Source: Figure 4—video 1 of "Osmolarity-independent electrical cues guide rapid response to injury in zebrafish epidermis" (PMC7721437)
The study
The authors injure the tailfin skin of living, anaesthetised zebrafish larvae 3 days after fertilization, film basal epidermal cells, and test which physical cues, including external ion composition, cell swelling and electric fields, affect them.

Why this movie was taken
It tests applied electric fields without a laceration wound. Two glass microelectrodes are inserted under the skin of a larva in dilute (hypotonic) medium, and about 10 min are allowed after impalement. Top: LifeAct-EGFP, which labels filamentous actin, in basal epidermal cells (maximum-intensity projection). Bottom: brightfield, with white circles marking the anterior (left) and posterior (right) electrodes. A cyan dot in the top panel shows that the field is on and which electrode is the cathode. Field on at 11.5 min (cathode anterior), reversed at 36.5 min (cathode posterior), off at 53 min with electrodes left in place. Target current about 1 µA. Printed clock 0 to 73 min; scale bar 100 µm.

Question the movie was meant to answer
Do basal epidermal cells in the living larva change their actin or movement when a field is applied, reversed or switched off, and if so how?

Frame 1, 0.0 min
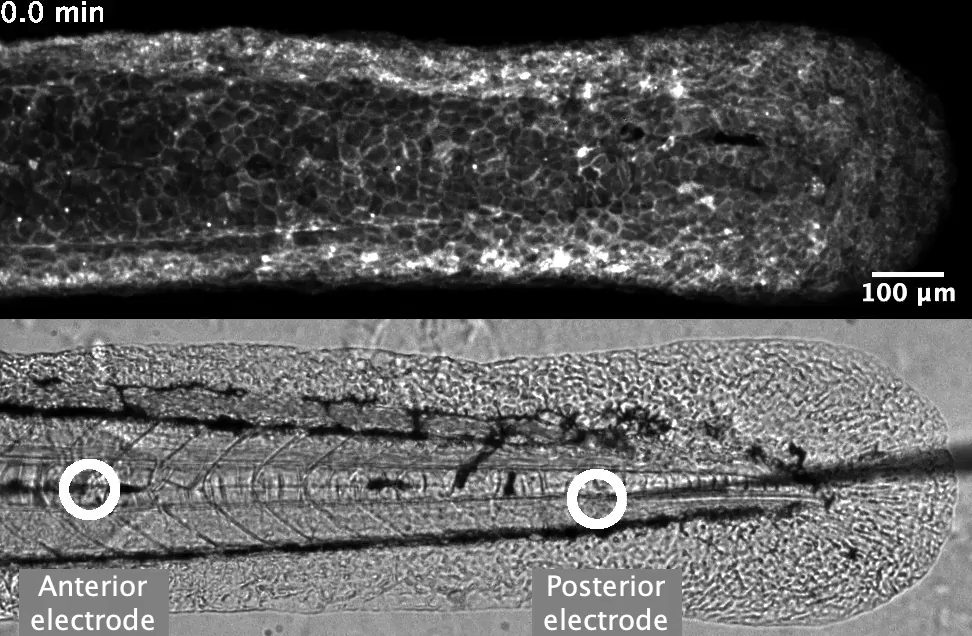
The skin of the larval tail is a two-layered epithelium: a superficial periderm over basal cells, which sit on a basement membrane around muscle and notochord. The periderm's tight junctions and the skin's ion transport keep salty interstitial fluid separate from the dilute medium and sustain a voltage across the skin. In other epithelia, a breach short-circuits that voltage, and current leaking out creates a lateral field with its cathode at the wound. Here the electrodes will impose a field beneath the skin without a laceration, testing whether the electrical cue alone can make basal cells polarise their actin and crawl, and whether reversing it redirects them.

The field is still off, and the basal cells look like a resting sheet. LifeAct marks cortical actin along their borders, so the flank appears as closely packed polygons with dim interiors and no shared direction of protrusion. The stronger signal along the dorsal and ventral fin folds probably reflects overlapping skin layers in the projection as well as real actin differences. Beside the posterior electrode, a few cells have unusually bright, actin-rich borders, plausibly a local response to impalement. The skin is therefore not entirely uninjured, and the minutes before switch-on serve as the baseline. One frame cannot show whether cells are already moving.

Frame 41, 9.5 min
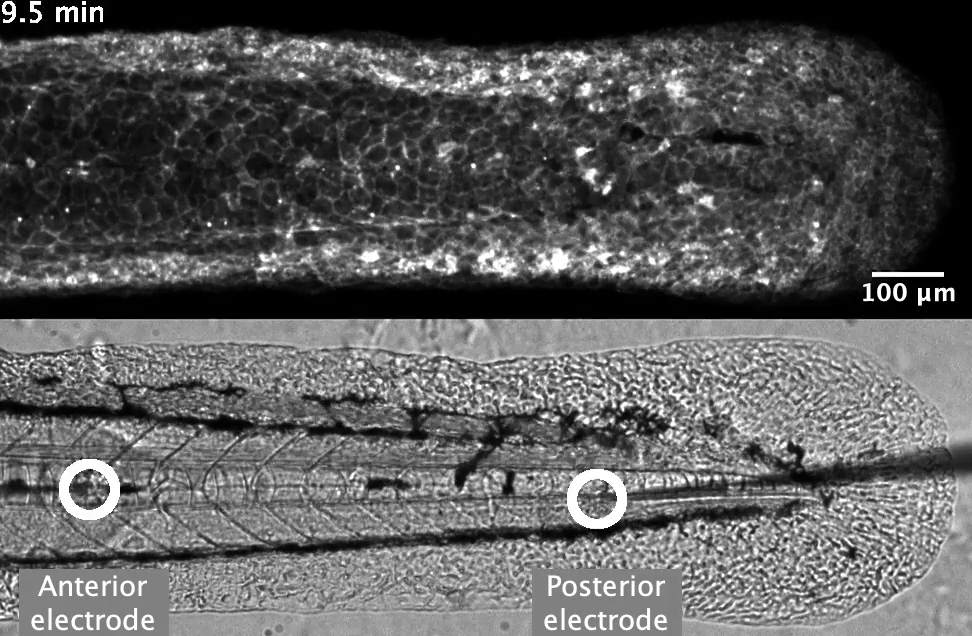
With no field applied, most basal cells stay in place as a closely packed sheet. The flank polygons and bright fin-fold patches keep their positions for 9.5 min, with no shared drift or common side of protrusion: mean movement along the body axis in the flank stays at about 0.1 µm/min or less. Their borders lose a little contrast in the first minutes and regain it, so there is no progressive loss of cortical actin.

The exception is beside the posterior electrode. There, a few cells with bright, ring-like borders lose that outline within about 4.5 min, and the LifeAct signal gathers into compact clumps that then change little. This is probably a local response to impalement: damaged or strained cells may contract their cortex, round up or collapse, perhaps helped by calcium entry or osmotic stress from leaking dilute medium. LifeAct alone cannot separate these possibilities.

The disturbance stays within a few cell diameters and does not set the wider sheet moving. Any coordinated, sheet-wide polarisation after switch-on would therefore stand out against this quiet baseline, while changes right beside the electrode need more caution.

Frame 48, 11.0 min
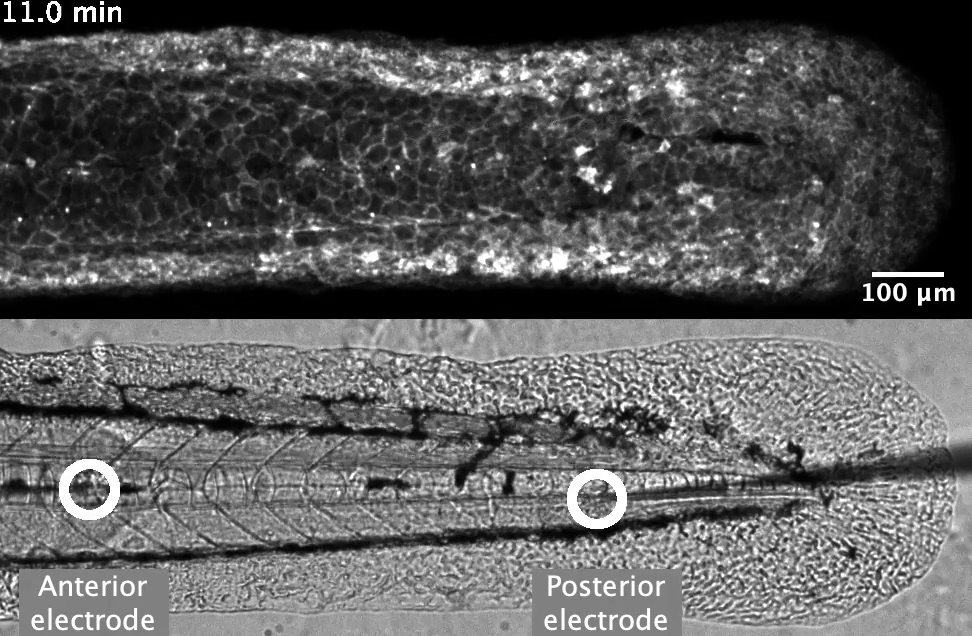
The basal cells remain a resting sheet in the last half minute before switch-on. Over these 1.5 min, the flank polygons keep their neighbours and cortical LifeAct outlines, with no shared drift or side-biased protrusion. The borders also keep their contrast, so cortical actin is not being lost.

Beside the posterior electrode, the compact actin-rich clumps hold their shape and position, so the local disturbance has stalled rather than spread. Probably the skin has sealed fairly well around the electrode shaft, or whatever leak remains is too small or too local to mobilise cells farther away; LifeAct cannot tell these apart. Either way, impalement in dilute medium is not by itself driving visible sheet-wide migration at this point, giving a stable reference for the anterior-cathode field due at 11.5 min.

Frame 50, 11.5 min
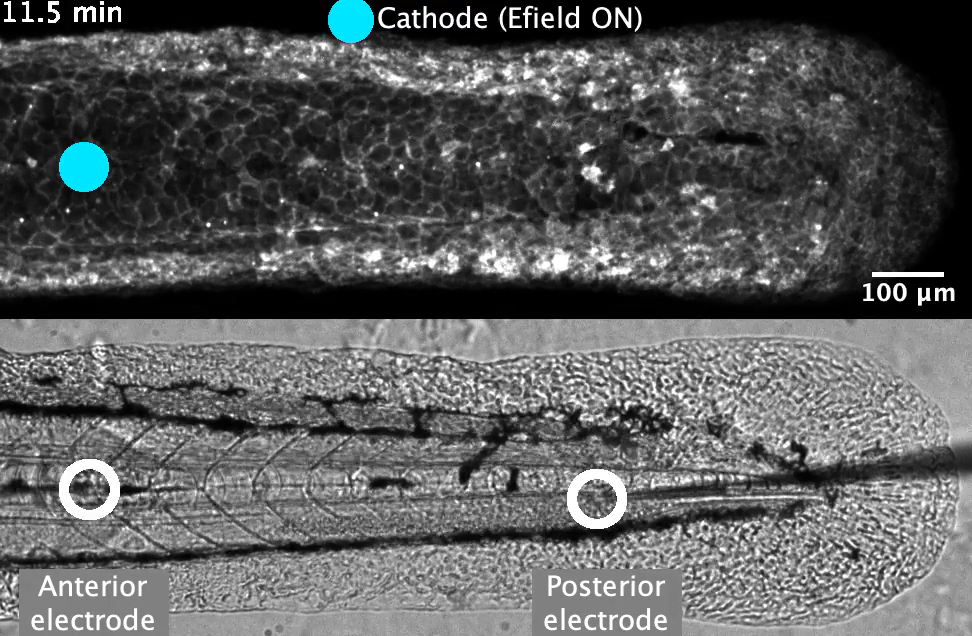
The basal cells are only now meeting the imposed field, and they have not visibly answered it. Flank polygons keep their neighbours and cortical LifeAct outlines, with no shared anterior or posterior protrusion, and the actin clumps beside the posterior electrode persist. Current should now be driving positive charge through the fluid beneath the skin toward the anterior cathode, although this single early frame cannot show how strong the field is at each cell.

The tail itself lengthens slightly in this half minute. Skin, flank pigment and fin tip all move posteriorly by about 4 to 6 µm from mid-flank backward, while tissue near the anterior electrode barely moves. A muscle response, current-driven fluid or a shift along the electrode could do this. A simple shortening twitch could not, and because skin and deeper tissue move together, this is not migration; it is also away from the cathode.

A lag would be unsurprising. Isolated zebrafish basal cells do steer toward the cathode, and in neutrophil-like cells a field redistributes a membrane sensor within about a minute (PMC11463530), but cells in an intact sheet must also loosen their cortical arrangement. A true response should appear as sustained, same-sided protrusion or travel across many cells.

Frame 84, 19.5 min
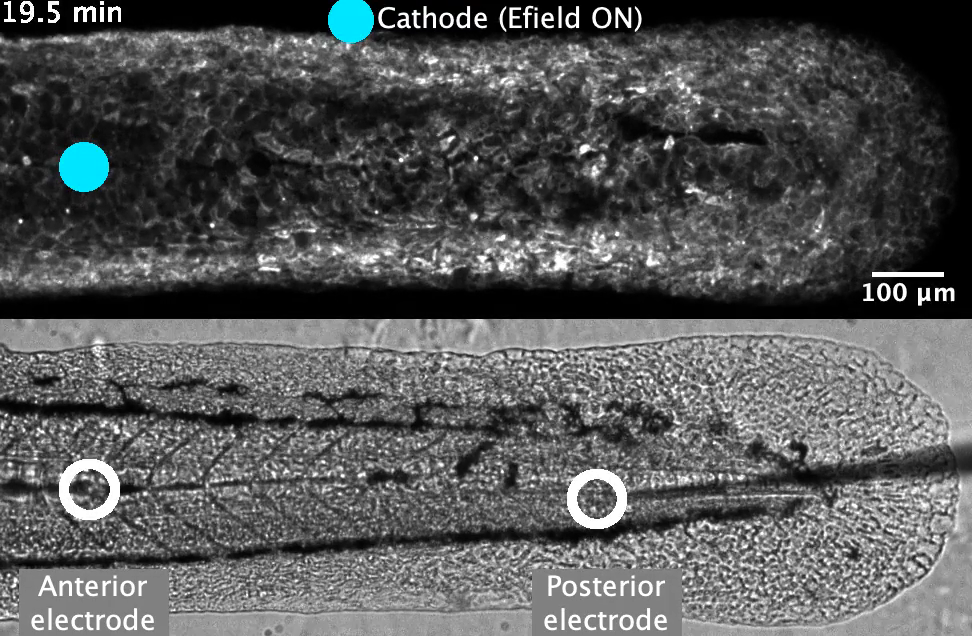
The basal cells are now responding to the field, replacing their resting cortical actin with a motile-looking arrangement. At 13 min the flank is still largely a honeycomb. Between about 14 and 15.5 min, outlines dim and break up between the electrodes, and by 17 to 19.5 min LifeAct gathers into curved edges and short streaks there and along the fin folds. These are probably protrusive fronts and stretched cell sides, built as Rac- and Arp2/3-type signalling shifts actin from the cortex.

A slow anterior drift begins with this change. Actin features between the electrodes move toward the cathode at roughly 0.2 to 0.4 µm/min, against almost none at baseline, while the caudal fin beyond the posterior electrode shows little drift and less remodelling, as expected where little current flows. Only a few micrometres have accumulated, so reversal will be the stronger test of direction.

The dark patches along the flank are probably lateral-line neuromasts, which lack the basal-cell marker; in zebrafish they sit along the horizontal myoseptum, linked by a stripe of interneuromast cells (PMC3488297). As the sheet loosens, this line shows as a dark crease and the patch near the posterior electrode widens, probably because basal cells are pulled away from it. Flank pigment also shifts dorsally by about 7 µm and the dorsal outline fills out, which fits local swelling, so current-induced injury remains a possible contributor.

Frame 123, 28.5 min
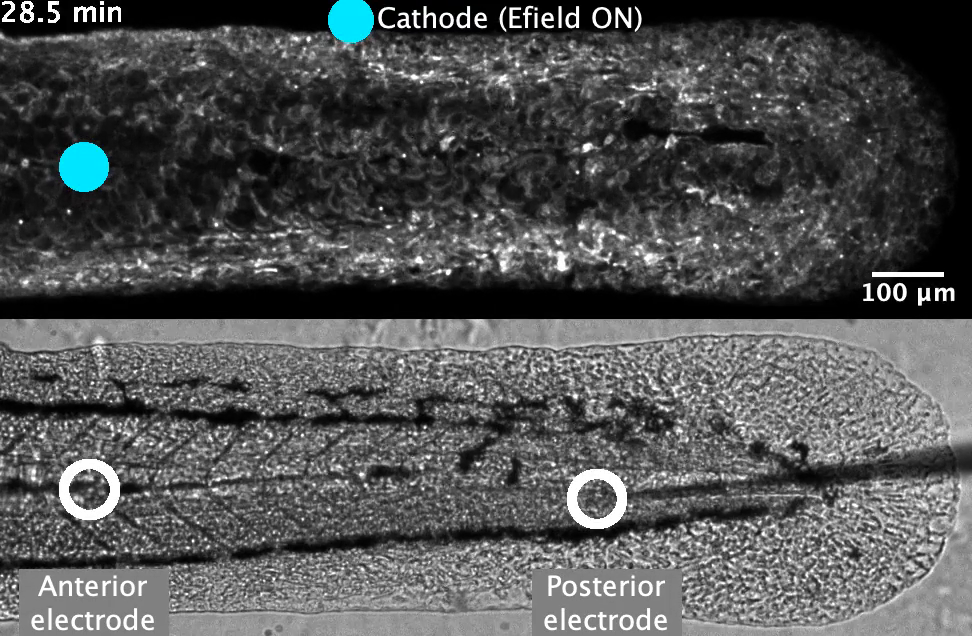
The basal cells sustain and extend their motile reorganisation under the steady field, consistent with a lasting response rather than a brief shock at switch-on. Between the electrodes, the short streaks give way by about 24 min to broader LifeAct crescents that keep changing shape to 28.5 min, while fin-fold actin forms longer streaks along the body axis. The crescents are probably broad lamellipodia maintained by branched actin assembly, and the streaks stretched cell sides or trailing edges. Honeycomb outlines also fade near the anterior electrode and in parts of the caudal fin, so the response may be spreading by weaker current or neighbour-to-neighbour pulling, although focus or bleaching could contribute.

The cells also keep creeping toward the anterior cathode. Flank and dorsal fin-fold features between the electrodes drift anteriorly at roughly 0.1 to 0.6 µm/min, fastest in the anterior half of the flank, while the caudal fin drifts very slightly the other way. Flank pigment shifts a few micrometres dorsally and posteriorly, so the anterior drift is not the animal sliding. Some bright puncta move a few micrometres posteriorly, against the cells, and may be fragments or material in another layer.

A narrow dark cleft opens in the ventral fin fold near the posterior electrode, perhaps from local tension. Crescent orientation remains mixed, so direction shows in the slow net travel more clearly than in protrusion shape.

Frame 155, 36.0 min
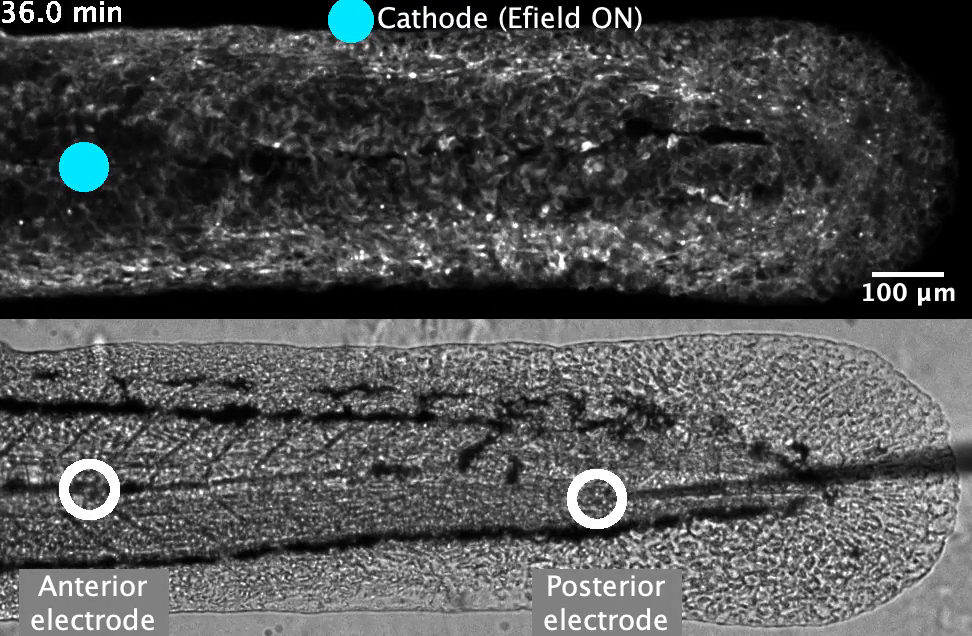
The basal cells keep remodelling their actin to the end of the first field period and travel toward the anterior cathode more clearly than before. Features in the flank ahead of the posterior electrode now drift anteriorly at roughly 0.2 to 0.9 µm/min and those in the dorsal fin fold at about 0.3 to 0.7 µm/min, fastest in the anterior half. Some fin-fold streaks have moved 15 to 20 µm since the response began. The caudal fin does not share this drift and pigment stays in place, so the travel belongs to basal cells between the electrodes. It is slow, and cells do not pile up at the cathode.

Between the electrodes, the clear LifeAct crescents of 28.5 min gradually become fainter, more irregular arcs and wisps by 36 min. Individual lamellipodia are probably turning over and sliding under neighbours, though bleaching or a focal change could also lower their contrast. Toward the anterior electrode, the remaining outlines look more ragged, consistent with more cells joining in.

In the ventral fin fold, long streaks break into shorter pieces and puncta, and the narrow cleft near the posterior electrode becomes less distinct, perhaps as cells spread across it, so it looks like a transient gap rather than a progressive tear. The unlabelled neuromast patches and bright midline clumps persist. This actively creeping state, not the resting sheet, is the reference for the reversal due at 36.5 min.

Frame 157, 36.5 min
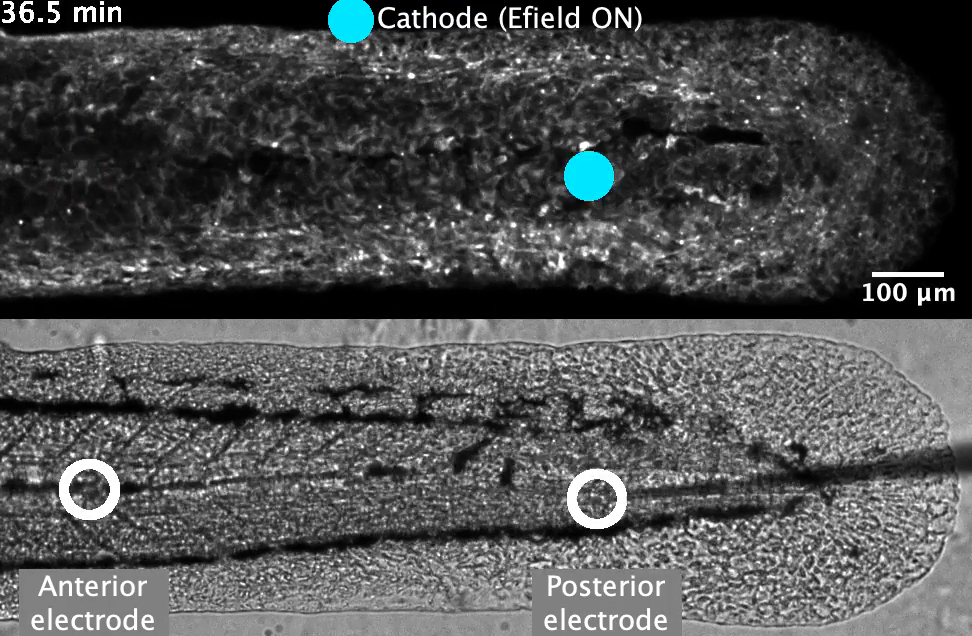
The basal cells now meet the opposite cue, with current beneath the skin driving positive charge toward the posterior cathode, but they have not visibly turned. Crescents and wisps between the electrodes keep essentially the same shapes and mixed orientations as 30 s earlier, and the fin-fold streaks keep theirs. The cells therefore still carry the actin arrangement built under the first field. That is expected if redirection requires membrane signalling to be rebiased and old lamellipodia to be dismantled before new ones form, and the first response also took minutes.

The tissue shifts mechanically at once. Pigment cells in the flank ahead of the posterior electrode move anteriorly by about 6 µm, the skin by about 1 to 4 µm and the fin tip by only 1 to 2 µm. At switch-on the tail moved by a similar amount in the opposite direction, so the sign of this shift follows the polarity. A stereotyped muscle twitch would not reverse; current-driven fluid, polarity-dependent muscle tone or movement along the electrode could. It is too fast and too deep to be epidermal migration. Sustained posterior-directed protrusion or travel over the coming minutes would be the evidence for directional sensing.

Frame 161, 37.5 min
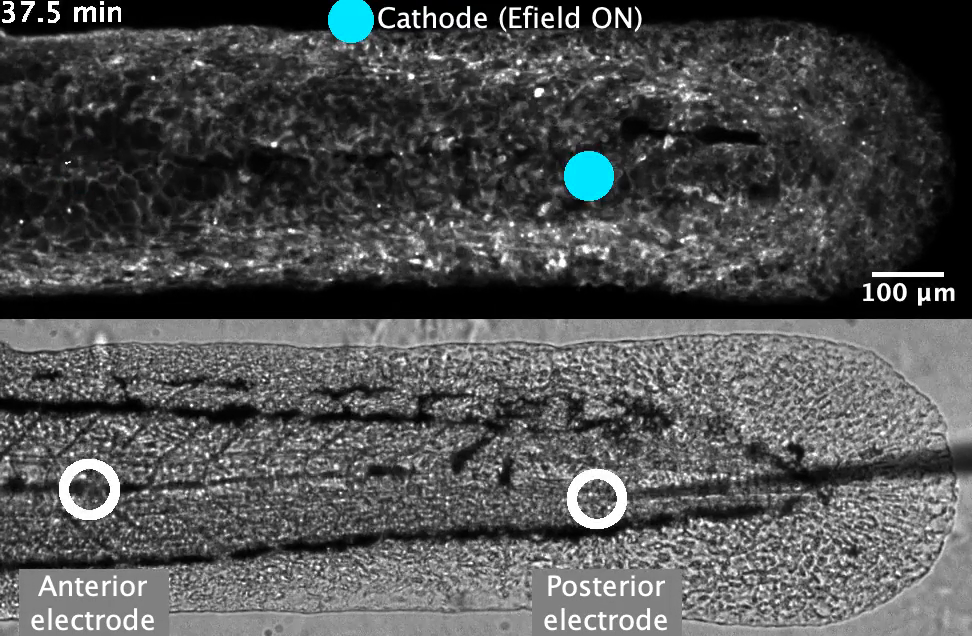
One minute after reversal, most basal cells still carry the motile actin pattern built under the first field. Between the electrodes, LifeAct crescents shift only slightly and keep mixed orientations, with no shared posterior protrusion, consistent with redirection needing minutes. The tail slips another few micrometres anteriorly by 37 min, cancelling its small lengthening at switch-on, and carries the skin with it.

Near the anterior electrode, polygonal cortical outlines become crisper, mainly between 37 and 37.5 min. The brightfield texture there hardly changes in that half minute, so a focal shift is not the obvious explanation. Cells around the former cathode may be rebuilding cortical actin as the old cue disappears, although the fluorescence focus could still have moved slightly.

The compact actin-rich clump beside the posterior electrode disappears by 37 min, and a similar one appears nearly 100 µm away, dorsal and anterior, then stays put. If it is the same clump, that is far too fast for crawling; probably a loosened cell or fragment was displaced by a twitch or fluid movement. This corrects my suggestion that such clumps might all be anchored, and it is not evidence of field-guided migration.

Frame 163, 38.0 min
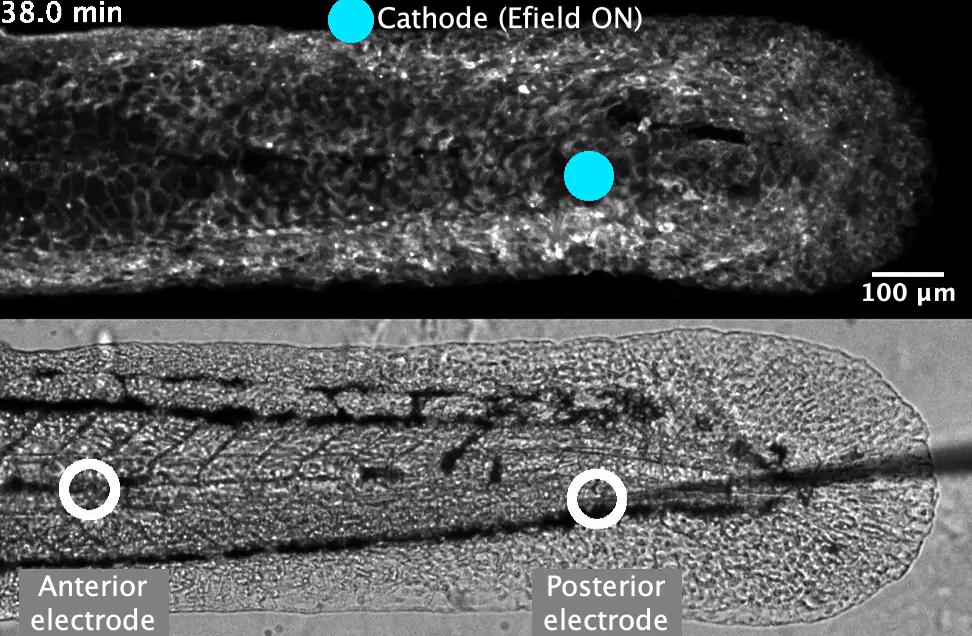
The tail itself moves in this half minute, carrying its skin along. The caudal fin tip and the pigment behind the posterior electrode shift anteriorly by roughly 25 µm, flank pigment farther forward by 10 to 12 µm, and tissue near the anterior electrode by only 6 to 8 µm. This graded shortening fits a sustained contraction of the tail muscle, perhaps driven by the current, although slippage along the electrode shaft is possible. It is too fast and too deep for basal cell crawling.

The skin buckles passively. The ventral fin fold puckers into a shallow notch beside the posterior electrode, the dorsal margin ripples, and LifeAct streaks around the electrode tilt obliquely. The dark, probably neuromast, patches move and change shape with the tissue.

Basal cell outlines sharpen from the anterior electrode well into the flank, but muscle boundaries sharpen too, so focus probably explains part of it. Crescents between the electrodes are clearer yet still mixed in orientation. Any posterior-directed response must now be judged against this displaced tissue, and compression could itself alter cell behaviour.

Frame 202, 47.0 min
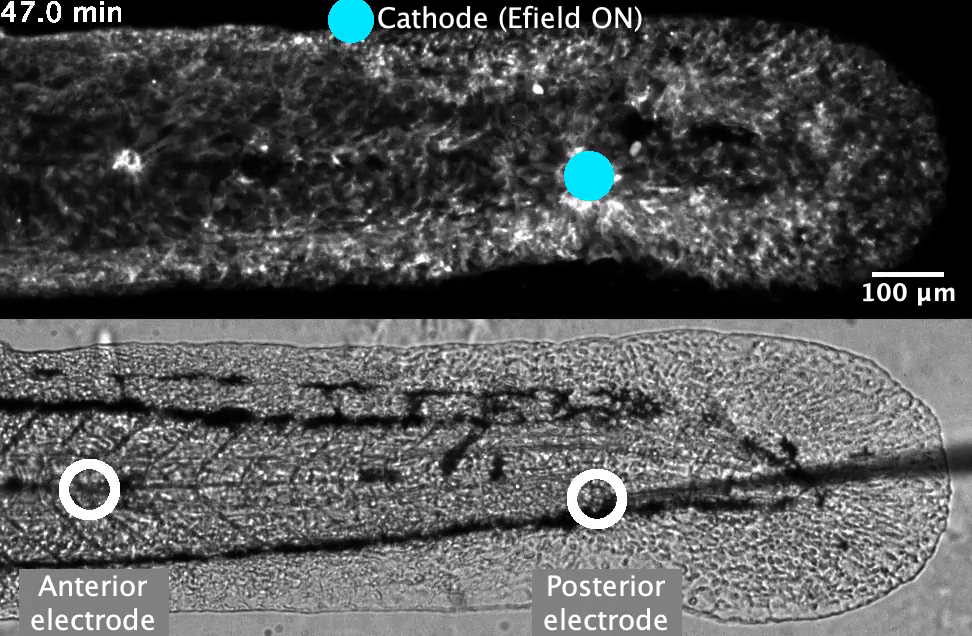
The basal cells now reverse and travel toward the new cathode, strong evidence that they read field direction. Once the tail has recovered about half its shortening, by 42 min, cells in the flank and dorsal fin fold ahead of the posterior electrode stream posteriorly at about 1 to 2 µm/min, while those behind it, in the caudal fin, move anteriorly at roughly 0.5 to 1 µm/min. Flow from both sides fits field lines focusing on a point cathode. LifeAct builds up around the electrode from about 41 min, with streaks radiating from it by 45.5 min, and two bright clumps drift about 20 µm posteriorly and 35 µm ventrally. Flank pigment instead shifts about 7 µm dorsally, so deeper tissue does not carry the cells posteriorly.

The LifeAct margin of the ventral fin fold recedes nearly 20 µm toward the electrode while the tail re-extends. The notch I called passive buckling is therefore probably at least partly basal cells being drawn inward, although the dorsal shift of the trunk contributes.

Near the anterior electrode, now the anode, a bright actin cable lines a gap at about 39.5 min and closes into a tight ring by 47 min as neighbours within about 100 µm move inward. This looks like purse-string closure of a small wound, perhaps made by the electrode or by anodal damage; around it the honeycomb breaks into wisps.

